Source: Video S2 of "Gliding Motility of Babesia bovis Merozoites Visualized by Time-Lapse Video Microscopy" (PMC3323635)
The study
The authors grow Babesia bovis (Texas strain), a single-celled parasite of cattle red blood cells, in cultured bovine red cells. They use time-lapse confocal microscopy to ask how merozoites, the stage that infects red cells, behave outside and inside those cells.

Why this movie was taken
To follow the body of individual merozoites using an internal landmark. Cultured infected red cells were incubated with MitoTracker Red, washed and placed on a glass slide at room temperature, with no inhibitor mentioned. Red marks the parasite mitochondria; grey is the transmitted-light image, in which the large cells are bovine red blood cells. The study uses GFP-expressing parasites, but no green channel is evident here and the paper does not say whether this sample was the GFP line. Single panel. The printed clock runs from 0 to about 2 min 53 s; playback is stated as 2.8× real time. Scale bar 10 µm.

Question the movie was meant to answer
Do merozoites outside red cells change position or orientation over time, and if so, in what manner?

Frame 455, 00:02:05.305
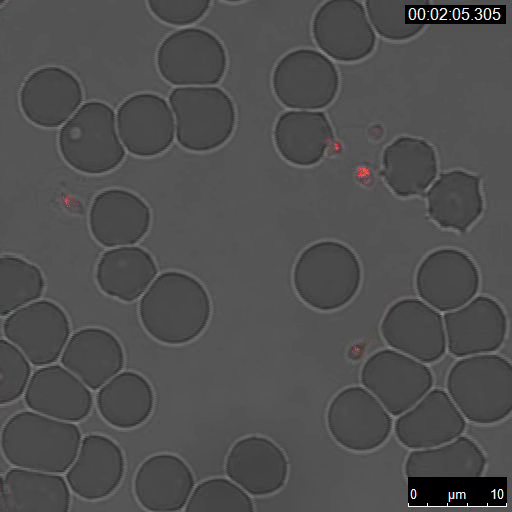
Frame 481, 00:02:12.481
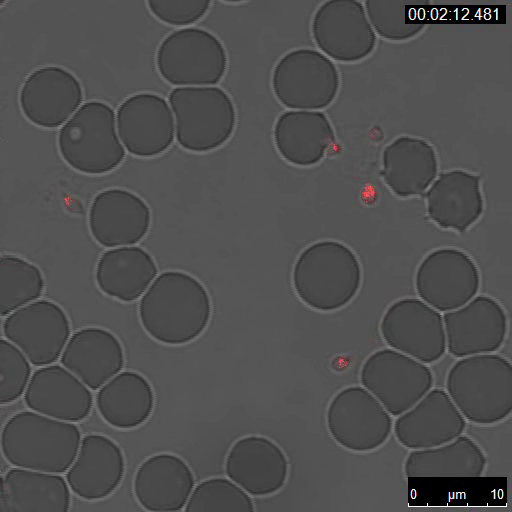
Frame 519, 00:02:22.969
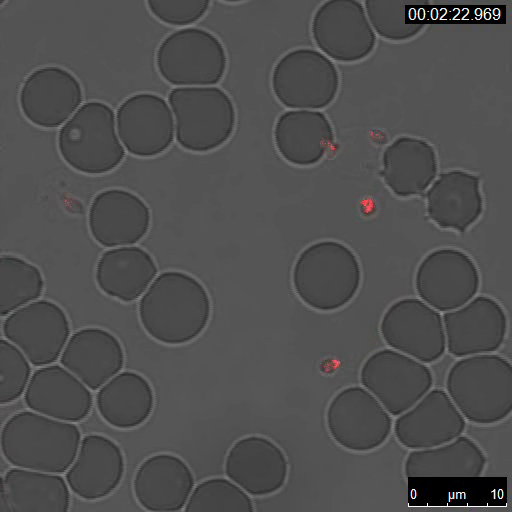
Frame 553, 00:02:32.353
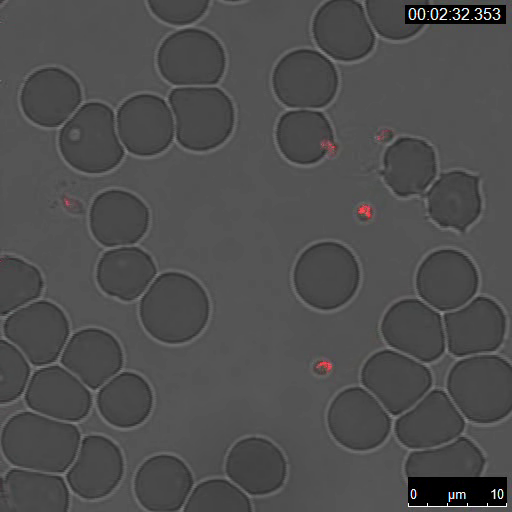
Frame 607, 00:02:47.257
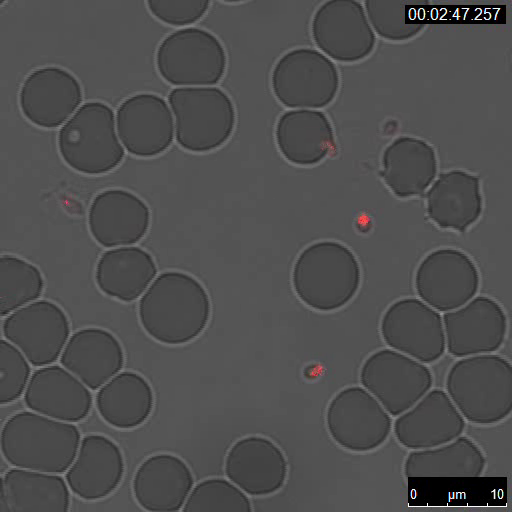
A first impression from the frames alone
Probable entry shows MitoTracker signal going in early while a dark cap stays outside, which conflicts with the gliding polarity. In gliding parasites the darker end usually leads and the mitochondrion trails, so it was read as posterior. In the probable invader, the signal at first lies mainly away from the host (about 118 s). A second part then bridges the rim, and most of the signal is inside the outline by about 160 s while a dark cap is the last part outside. If the dark end is anterior, the reverse order is expected. Either the mitochondrion is drawn forward or stretched during entry, or the landmark is not fixed, or the parasite slid over the host. The notes call the cap posterior without resolving this. The conflict is seen; the explanations are inference.

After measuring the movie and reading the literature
Mitochondrion starts behind as a parasite enters
In the one Babesia parasite seen pushing into a red cell, the labelled mitochondrion begins on the side facing away from the host, as in gliding, and only later spreads across the rim, so a reversed order of entry is not shown.

The claim is that a B. bovis merozoite entering a red cell takes its mitochondrion in early and leaves a dark end outside, contradicting gliding, where the dark end leads and the mitochondrion trails. What would settle it (an apical marker, a membrane dye, a z-stack) does not exist for this event, and the other 4 movies have no MitoTracker. Everything rests on 1 of 1 rim parasite.

The gliding polarity holds in the 2 gliders measured: red trailed in 74/74, 64/64 and 7/7 samples and in 70/74, 62/62 and 7/7 with a tighter mask. The dark side also tends to lead (72/74, 50/62, 5/7), but the darkest point does so only about 60% of the time. Darkness is a tendency, not a fixed pole marker.

At the rim, the start of the event shows the same polarity. Before frame 480 red lies away from the host in 9/9 windows, and at 115-119 s 0-5% of it is inside at a middle cut. The rim then opens and an inner lobe forms. A dimmer red patch appears inside from about 134 s while the main peak is still outside. By the end about half of the red is inside, 0.2-0.8 depending on cut, and an outer lobe remains. Entry, if it is entry, is unfinished.

The dark cap is not shown to be mitochondrion-free. Until about 142 s the red peak follows 1.4-2 px behind it with about 80% of peak red at the cap, though this separation is at the chroma resolution.

Some measurements go the other way. After frame 481 the red centroid lies on the host side of the outer-body midpoint in 6/6 windows (that midpoint omits the inner lobe), and red recedes from the cap. So "mitochondrion last" is too strong: rear at first, then spread across the rim. A stretched or forward-drawn mitochondrion is possible, as nuclei are squeezed in Toxoplasma and Plasmodium. But part of the inner chroma was frozen before the patch appeared, red was diffuse earlier, and overlap or abortive entry is not excluded; in Video S3 one of two parasites at rims still protrudes.

All five source figures were viewed; none shows the mitochondrion during entry. The nearest paper opened films B. divergens invading with MitoTracker as a label.

Conclusion: red positions partly confirmed; reversed polarity not supported; cause of the late shift untested.

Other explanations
1. Mitochondrion stretched or drawn forward through the entry constriction (about 0.25, compatible with the best reading). FOR: red both sides of the rim from 134 s; centroid shift in 6/6 late windows; recession from the cap. AGAINST: 2-px chroma blocks and frozen blocks before the jump; diffuse red shortly before, at frames 361-395; rotation and focus alter the projection.

2. Sliding over or under the host, or abortive entry (about 0.4). FOR: outer lobe persists to the end; one S3 parasite still protrudes; the paper needed z-stacks to confirm entry. AGAINST: rim opens at the contact, an inner round lobe forms, outer edge moves inward about 6-7 px.

3. Entry with the mitochondrial end first (about 0.05). AGAINST: at the middle cut 95-100% of red is outside at 115-119 s and the main peak follows. FOR: dark end trails here but tends to lead in gliders.

4. Cap is only a refractive host edge (about 0.3). FOR: it stops at about 4.5 px while red continues inward. AGAINST: it moves with the red peak before that. Either way there is no conflict.

5. Landmark not fixed: red changes sides at frames 271-403. Real, and it limits every single-plane polarity claim here, including mine.

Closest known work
Nearest: PMC6148197 (passages opened): B. divergens with MitoTracker Green and PKH26 filmed during invasion. Same: mitochondrial dye in an invading Babesia merozoite; apical-end contact; 38-126 s. Differs: dye used as parasite label; the passages read give no order of mitochondrial entry; its videos were not viewed. Left as new: only the unproved possibility that the mitochondrion spans the rim during entry.

PMC6893294 (passages opened): Toxoplasma and Plasmodium nucleus constricted at the junction. Same kind of organelle squeezing; different organelle and species.

PMC3323635 (source): MitoTracker in gliding only.

PMC8379152 (passages opened): B. bovis invasion kinetics; no mitochondrial data found.

PMC8206130 (not opened, abstract only): 4D Plasmodium invasion.

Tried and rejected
A circle fit with a wrong host centre was discarded; the ellipse fit changes with host rounding, so a drift-corrected fixed axis and several cuts were used. A track of the glider at frames 1-33 gave no output. The lower glider was lost in a check and rerun in a check. A flicker-based body outline meant to include the inner lobe failed its control: it put the body's inner edge at -12.5 px at frames 421-435, before entry, so its offsets were not used. Those offsets ran from about +5 to between -2.3 and +0.4. The step at frame 487 is not a keyframe (global updates at 301 and 601), but chroma was partly frozen before it. Early red quantiles before about 100 s include the sibling and were not used. Correction to my first version: it said S5 starts after invasion, but Fig 5 begins before entry.

